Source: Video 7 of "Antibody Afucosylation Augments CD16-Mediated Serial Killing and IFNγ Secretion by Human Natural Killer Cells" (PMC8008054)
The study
The authors coat CD20-expressing target cells with an anti-CD20 IgG1 antibody or its afucosylated version (anti-CD20-AF, which binds the Fc receptor CD16 on NK cells more strongly), add primary human NK cells, and compare contacts, killing and detachment.

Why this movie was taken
It belongs to the experiments in 3D Matrigel, meant to be more physiological than flat microwells. NK cells (Calcein Red-Orange) are shown in blue, antibody-coated 721.221 B-lymphoblastoid targets (Calcein Green) in green, and dead cells (To-Pro-3) in red, over brightfield in grey. NK cells and targets were mixed 1:3. Which of the two antibodies was used here is not stated. Single panel, confocal, 20x objective, an enlarged region; no scale bar. Images were taken every 3 min for 6 h; this clip has 50 frames. The printed clock runs from 00:00 to 00:49, apparently one step per frame; its unit is not given and does not obviously fit the 3 min interval.

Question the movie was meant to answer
How does an NK cell in a 3D matrix interact with the coated targets around it over time, and what happens to the cells it contacts?

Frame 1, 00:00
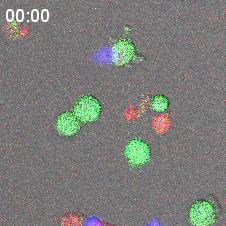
Antibody-dependent killing is already under way here: one NK cell is pressed broadly against a CD20-bearing B-lymphoblastoid target, while other targets within reach remain untouched. The anti-CD20 Fc tails on the target engage CD16 on the NK cell. From other work, this signals through ITAM-bearing adaptors, tightens adhesion and polarises lytic granules toward the synapse, where perforin and granzymes are released. Afucosylation strengthens the CD16 grip, which could speed killing but might also affect how readily the NK cell lets go and finds another target; Matrigel adds the need to crawl through a matrix.

Live cells trap calcein behind intact membranes, whereas To-Pro-3 reaches DNA only after the membrane fails. The engaged target still holds calcein and excludes To-Pro-3, but its ragged outline and small surrounding fragments suggest blebbing, so it has probably already been hit. By contrast, a touching pair and a lone target nearby are round, bright and have no NK cell attached. Several To-Pro-3-positive bodies lie among them, next to a small calcein-retaining cell or fragment; they died before the clip began, and their killer is unknown. At the lower margin, another NK cell abuts a dead cell, perhaps after killing it.

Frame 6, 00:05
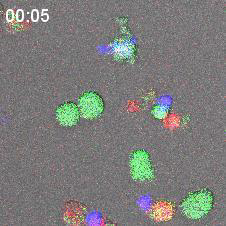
A searching NK cell enters from the lower margin and crawls through the Matrigel, its elongated body consistent with amoeboid migration. It passes between the intact pair and the lone target without a visible stop, pauses against the To-Pro-3-positive bodies, then rounds up on the small calcein-retaining cell beside them. Passing near a coated target is therefore not enough; CD16 probably needs direct membrane contact, and a dead cell's remaining antibody could still hold an NK cell briefly.

The first NK cell has not let go. It has spread across its target, yet that target holds about as much calcein as at the start and shows no clear To-Pro-3. Its ragged edge and thin processes still hint at injury, but prolonged, spreading contact has not visibly opened the membrane. Near the lower margin, another NK cell shifts around a target yet stays attached. That target carries To-Pro-3 with residual calcein from the moment it comes into view, suggesting recent permeabilisation, so death has not triggered immediate release.

The lone target elongates without visible NK contact and stays bright, probably from its own cortical motility rather than attack.

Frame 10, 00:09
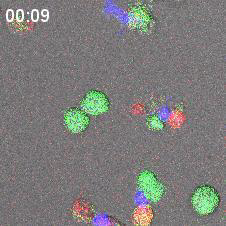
The NK cell near the lower margin now bridges two targets: still attached to its To-Pro-3-positive victim, it also touches the formerly lone target. Both sides closed the gap. The NK cell swung its dead victim up toward the target, while the target shifted by about two-thirds of its diameter toward them, touched the corpse with a tapered end, then met the NK cell as that cell moved round the corpse. B-lymphoblast motility can thus help bring prey to a killer that has not let go, so serial contact need not wait for detachment. The new target stays calcein-bright and excludes To-Pro-3, so no hit is visible yet.

The first NK cell has gathered to one side of its target and stretched out ahead of it; both move toward the upper margin, so it is probably towing its prey by the CD16–antibody adhesion. That target, no longer covered, still holds most of its calcein.

In the central cluster, the NK cell stays wedged between the dead body and the small cell, whose calcein becomes patchier, perhaps early injury. The uncontacted pair remains intact.

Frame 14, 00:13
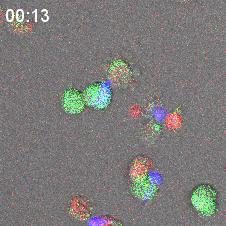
The first NK cell has begun a second attack without releasing its first victim. It reverses direction and crawls back toward the intact pair with its target in tow, elongates until its front meets one member, then spreads over that cell while a narrow rear extension still reaches the old target. CD16–antibody bonds probably hold that rear attachment while the front keeps crawling. The dragged target loses about half its calcein within a step, then shows To-Pro-3 in its interior with a rim of residual calcein: its membrane is failing, well after contact began. The newly engaged cell remains calcein-bright and excludes To-Pro-3.

In the central cluster, the small cell beside the NK cell collapses to a bright remnant amid faint debris, supporting the earlier suspicion of injury, though without clear To-Pro-3.

Near the lower margin, the NK cell moves across its newer target, which has already lost about a third of its calcein since contact but still excludes To-Pro-3, so early damage is likely. The corpse abruptly appears on the target's opposite side, probably swung round by a persistent attachment. The uncontacted target nearby changes shape reversibly yet stays intact.

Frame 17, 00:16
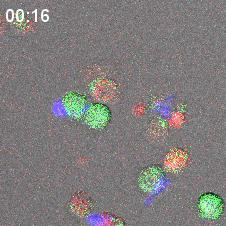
The first NK cell is now probing a third target without waiting for the others to die. It slides from the nearer member of the pair onto its partner, crosses that cell and gathers its body on the far side, leaving a thin strand between the two. The dying first victim follows it up against the pair, so a tether probably persists, although no unbroken link is visible. That victim's To-Pro-3 signal strengthens as its calcein thins to a rim, confirming membrane failure. Both pair members stay calcein-bright and exclude To-Pro-3. Either no lethal hit was delivered in passing or, as with the first victim, permeabilisation lags contact.

Near the lower margin, the NK cell spreads over its target, then stretches along one side with a rear extension reaching into the matrix. The target's calcein dims, suggesting early injury. The corpse now rests against this target rather than clearly against the NK cell.

In the central cluster, a rounded body with weak To-Pro-3 emerges beside the calcein remnant, making death there more likely, while the NK cell stays and extends protrusions. The uncontacted target remains intact.

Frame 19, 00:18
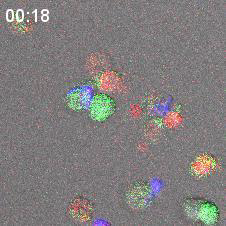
The NK cell near the lower margin has let its older victim go while keeping its newer one. The To-Pro-3-positive corpse separates from the newer target and then lies well away from both cells. Meanwhile the NK cell pulls in its rear extension, rounds up and ends on another side of the newer target, still attached by a narrow base. Detachment thus came long after permeabilisation and after the next engagement; fading CD16 signalling or loss of antibody-bearing membrane from the corpse could explain it. The newer target's calcein thins further, with scattered To-Pro-3 at most, so it is probably injured.

The first NK cell has turned back and spreads over one pair member, up to its junction with the other. The covered member looks dimmer, partly from overlap; its partner stays bright. In turning back, the NK cell also touches its first victim again, so it is in contact with old and new targets together. That victim now fills with To-Pro-3 as its calcein rim shrinks, and a faint To-Pro-3-positive balloon lies against it, probably swollen or detached membrane holding leaked nucleic acid.

The uncontacted target abruptly gains a large, calcein-poor lobe without a visible NK cell. This may be a bleb, or another cell coming into focus.

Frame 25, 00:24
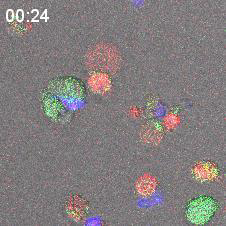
The NK cell near the lower margin completes the first kill it makes from start to finish in view. It slides around its newer target, fans out and stays attached while To-Pro-3 rises through the target, which finally contracts into a compact, strongly positive body with little calcein. That confirms the suspected injury, and again membrane failure does not bring immediate release.

The first NK cell circles its covered pair member, reaches toward the partner, then wedges between them, holding both. The covered cell sheds a pale, ring-like bleb that persists, suggesting a damaged cortex. The partner stays bright until the last step, when it abruptly enlarges and loses nearly half its calcein. This fits perforin-driven swelling and leakage, although neither cell shows clear To-Pro-3 yet. The first victim is out of visible contact with the NK cell again, but it shifts the same way when the NK cell and pair move, so it is probably still linked, directly or through the pair. The To-Pro-3-positive balloon beside it grows larger than the corpse itself.

The uncontacted target's lobe vanishes, and a later two-lobed shape also resolves. With calcein retained, reversible blebbing or motility seems likelier than injury.

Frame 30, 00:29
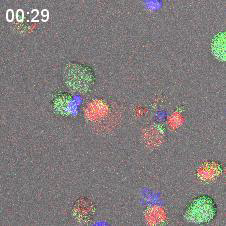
The first NK cell now lets one pair member go and concentrates on the other. It contracts from a stretched bridge into a compact body, touching both members and its first victim at once, then broadens over the previously covered cell while the partner separates. The partner regains a compact outline right after its swelling, but its calcein does not recover: it stays at about half and keeps sinking without NK overlap, so slow leakage through a membrane damaged while it was held is likely, unless part of the loss is a focus shift. Neither cell shows clear To-Pro-3.

The first victim swings abruptly round against the NK cell and then stays beside it, the motion expected of a tethered body, though the tether itself is not seen. The large, faint To-Pro-3-positive sphere circles with this corpse, which fits a membrane balloon holding leaked nucleic acid, though another dead cell stuck to it is possible.

Near the lower margin, the NK cell passes from one side of its second victim to the other and fans out, still attached: killing has not ended adhesion. The uncontacted target becomes two-lobed twice and rounds up each time, with calcein intact, supporting reversible motility.

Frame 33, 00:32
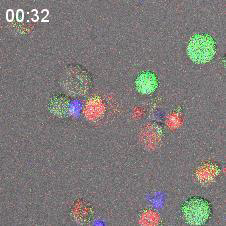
The first NK cell has now injured both pair members. The partner it released keeps losing calcein with no NK cell over it, until it is a pale body about as large as before. Because its outline persists, leakage through a damaged membrane now looks likelier than a focus shift, although its To-Pro-3 flecks remain too sparse to call death. The member still held also pales step by step. Injury can therefore progress after release, consistent with a hit delivered during the earlier contact.

The NK cell contracts into a compact body between this target and its first victim, touching or nearly touching both. The faint To-Pro-3 sphere stays beside that corpse, its outline less distinct.

The lower NK cell draws in its fan and moves round its second victim to a narrow contact, perhaps beginning to detach. The central NK cell dims, through dye loss or a shift in depth.

Fresh calcein-bright targets arrive, one suddenly beside the central cluster, probably from another depth; no NK cell has visibly engaged them.

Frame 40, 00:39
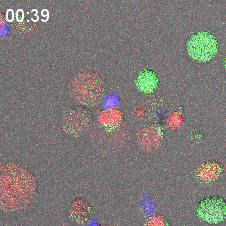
Both members of the pair are now failing after the first NK cell has moved off them. The partner released earlier stays pale and swollen while To-Pro-3 gradually spreads through it, confirming membrane failure well after contact. The second member, released at the start of this interval, swells and loses most of its calcein, but its To-Pro-3 remains only flecks. Granzyme or perforin damage from the earlier synapse probably progresses without the killer, although damage from other sources cannot be excluded.

The NK cell, meanwhile, crawls round its first victim and ends wedged between that corpse and the dying partner. Residual antibody–CD16 bonds may hold it there, leaving the bright target close by untouched. The faint To-Pro-3 halo, hard to see for a while, is clear again beside the corpse.

The lower NK cell briefly lifts almost clear of its second victim, then touches it again: detachment looks reversible. A greatly swollen To-Pro-3-positive body appears at the margin, its killer unseen.

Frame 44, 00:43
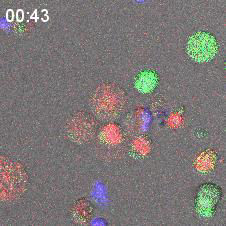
The first NK cell finally lets go of its first victim, long after that cell died. It slides from the far side of the corpse to the near side, stretches away from a narrow last contact, then breaks free and crawls quickly toward the lower margin, ending near a cell that was already dead when the movie began. The calcein-bright targets stay unengaged, so release restores searching but does not guarantee a new hit.

The lower NK cell leaves differently. It elongates and migrates into the central cluster while its To-Pro-3-positive second victim trails behind, so its partial lift-off last time was not true detachment. Rear adhesion, probably CD16 still bound to antibody, can evidently tow a corpse through the matrix. On the way it sweeps over the permeabilised body that had sat in one place since it appeared; that body shifts and moves on with it, so the NK cell has probably picked up a second corpse. It then settles against a small dead one, with its victim close behind.

Without their killer, both former pair members take up more To-Pro-3. In the second it is now diffuse rather than flecked, making membrane failure likely there too.

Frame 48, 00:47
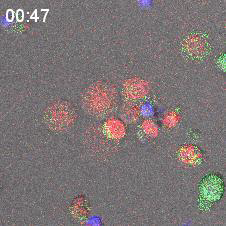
The lower NK cell strikes again while its second victim still trails close behind. It crawls up through the central cluster, reaches the calcein-bright target beside it and flattens broadly against it, as in a forming synapse, and the target's calcein is already about a quarter down. One step later that target has lost most of its calcein, and To-Pro-3 then fills its still-rounded body. Earlier victims leaked long after contact, so this fast lysis probably reflects a heavy perforin hit rather than slower granzyme-driven death, unless an out-of-plane contact came first. The NK cell rounds up at once and edges back, contracting its synapse but staying within the corpses.

A large target farther off also abruptly exchanges calcein for To-Pro-3 with no NK cell visibly attached; a delayed hit, an attacker at another depth or spontaneous death are all possible.

The first NK cell, now unburdened, passes the NK cell and dead target at the lower margin and leaves the field. The lobed target blebs but keeps its calcein.

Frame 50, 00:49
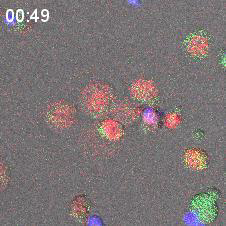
A new synapse is probably forming as the movie ends, on the lobed target that had stayed unengaged. An elongated NK cell enters from the lower margin, touches the target's narrow lobe with its front, then shortens and rounds up against it. That switch from crawling to holding fits CD16 engaging the antibody coat and halting migration. The target shifts toward its attacker and reshapes its lobes, but keeps calcein and excludes To-Pro-3, so no hit is visible. This attacker could be the first NK cell returning, but its identity was lost outside the field.

In the cluster, the lower NK cell settles back over what is probably its own second victim; their signals now overlap, more likely one lying above the other than the NK cell dying. Death is still not freeing it.

The distant target that had just lost its calcein takes up more To-Pro-3, concentrated in its interior, probably its nucleus, inside a thin calcein rim; still no NK cell is visible on it. At the lower margin, another NK cell stays beside its long-dead neighbour.

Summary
NK cells crawl through Matrigel and stop when they touch a coated target, where CD16 probably binds the antibody's Fc tails. Lytic granules then presumably damage the target. Calcein loss and To-Pro-3 entry show its membrane failing.

The first NK cell was attached at 00:00. It towed its target, whose calcein fell at 00:11 and whose interior took up To-Pro-3 by 00:13 as the NK cell spread onto one of a touching pair. It handled the two pair members until about 00:28 and 00:32. Both began to pale while held, and became permeable only after release (To-Pro-3 rising from about 00:36 and 00:40). Visible contact with its first victim lapsed at 00:14–00:16 and 00:19–00:24, but that body moved with it and ended against it until release at about 00:42.

A second NK cell, already holding a permeabilised target, met another at 00:09, dropped the older corpse by 00:18 and held the newer target, which leaked calcein from the start, through its death at 00:24. It then towed that corpse into the central cluster, where a third target met at 00:45 lysed within about two steps.

At 00:49 a long-spared target was contacted but remained intact. If each step is the stated 3 min, the movie spans about 2.5 h.

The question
The movie answers this partly. Individual NK cells engage several targets in series, often starting a new contact before releasing the last, and most targets they visibly held became To-Pro-3-positive. Frames 00:00, 00:13, 00:24 and 00:39 show the first NK cell's sequence; 00:13, 00:24 and 00:47 show the second's. Release can come long after target death, or before visible membrane failure.

The causal link is weaker. Contacts outside the plane could be missed, and one distant target died without visible NK contact (00:47). 721.221 cells largely lack HLA class I, and IL-2-activated NK cells kill them without antibody (PMC1828617), so antibody-independent killing is possible. Without the antibody's identity or a comparison movie, no effect of afucosylation can be inferred.

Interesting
First, NK cells tow dying and dead targets, and one seems to pick up a second corpse (00:42–00:44). Persistent CD16–antibody bonds at the rear could hold them; in other work CD16 shedding helps NK cells detach, also in Matrigel (PMC6122987). But NK cells can also stay on lysed 721.221 cells without antibody (PMC1828617). I am fairly confident of the towing, less so of its cause; CD16 blockade or shedding inhibitors, with membrane-labelled NK cells, would test it.

Second, victims die differently: some become compact and strongly To-Pro-3-positive, while the pair swelled, paled and leaked slowly, and another lysed almost at once. This could reflect different perforin and granzyme doses. Repeated CD16 stimulation lowers perforin release in other work (PMC6122987), yet the second NK cell's fastest kill came last, so a simple decline does not fit it. I am moderately sure the forms differ. Granule-release imaging with a granzyme or caspase reporter and volumetric imaging would help.

Third, one target moved about two-thirds of its diameter toward an NK cell that was also swinging its corpse up to it (00:05–00:09), so B-lymphoblast motility may raise encounter rates. I am fairly sure of the movement, though one event cannot show attraction. Tracking targets with and without NK cells, or with target actomyosin inhibited before mixing, would separate chance from guidance.

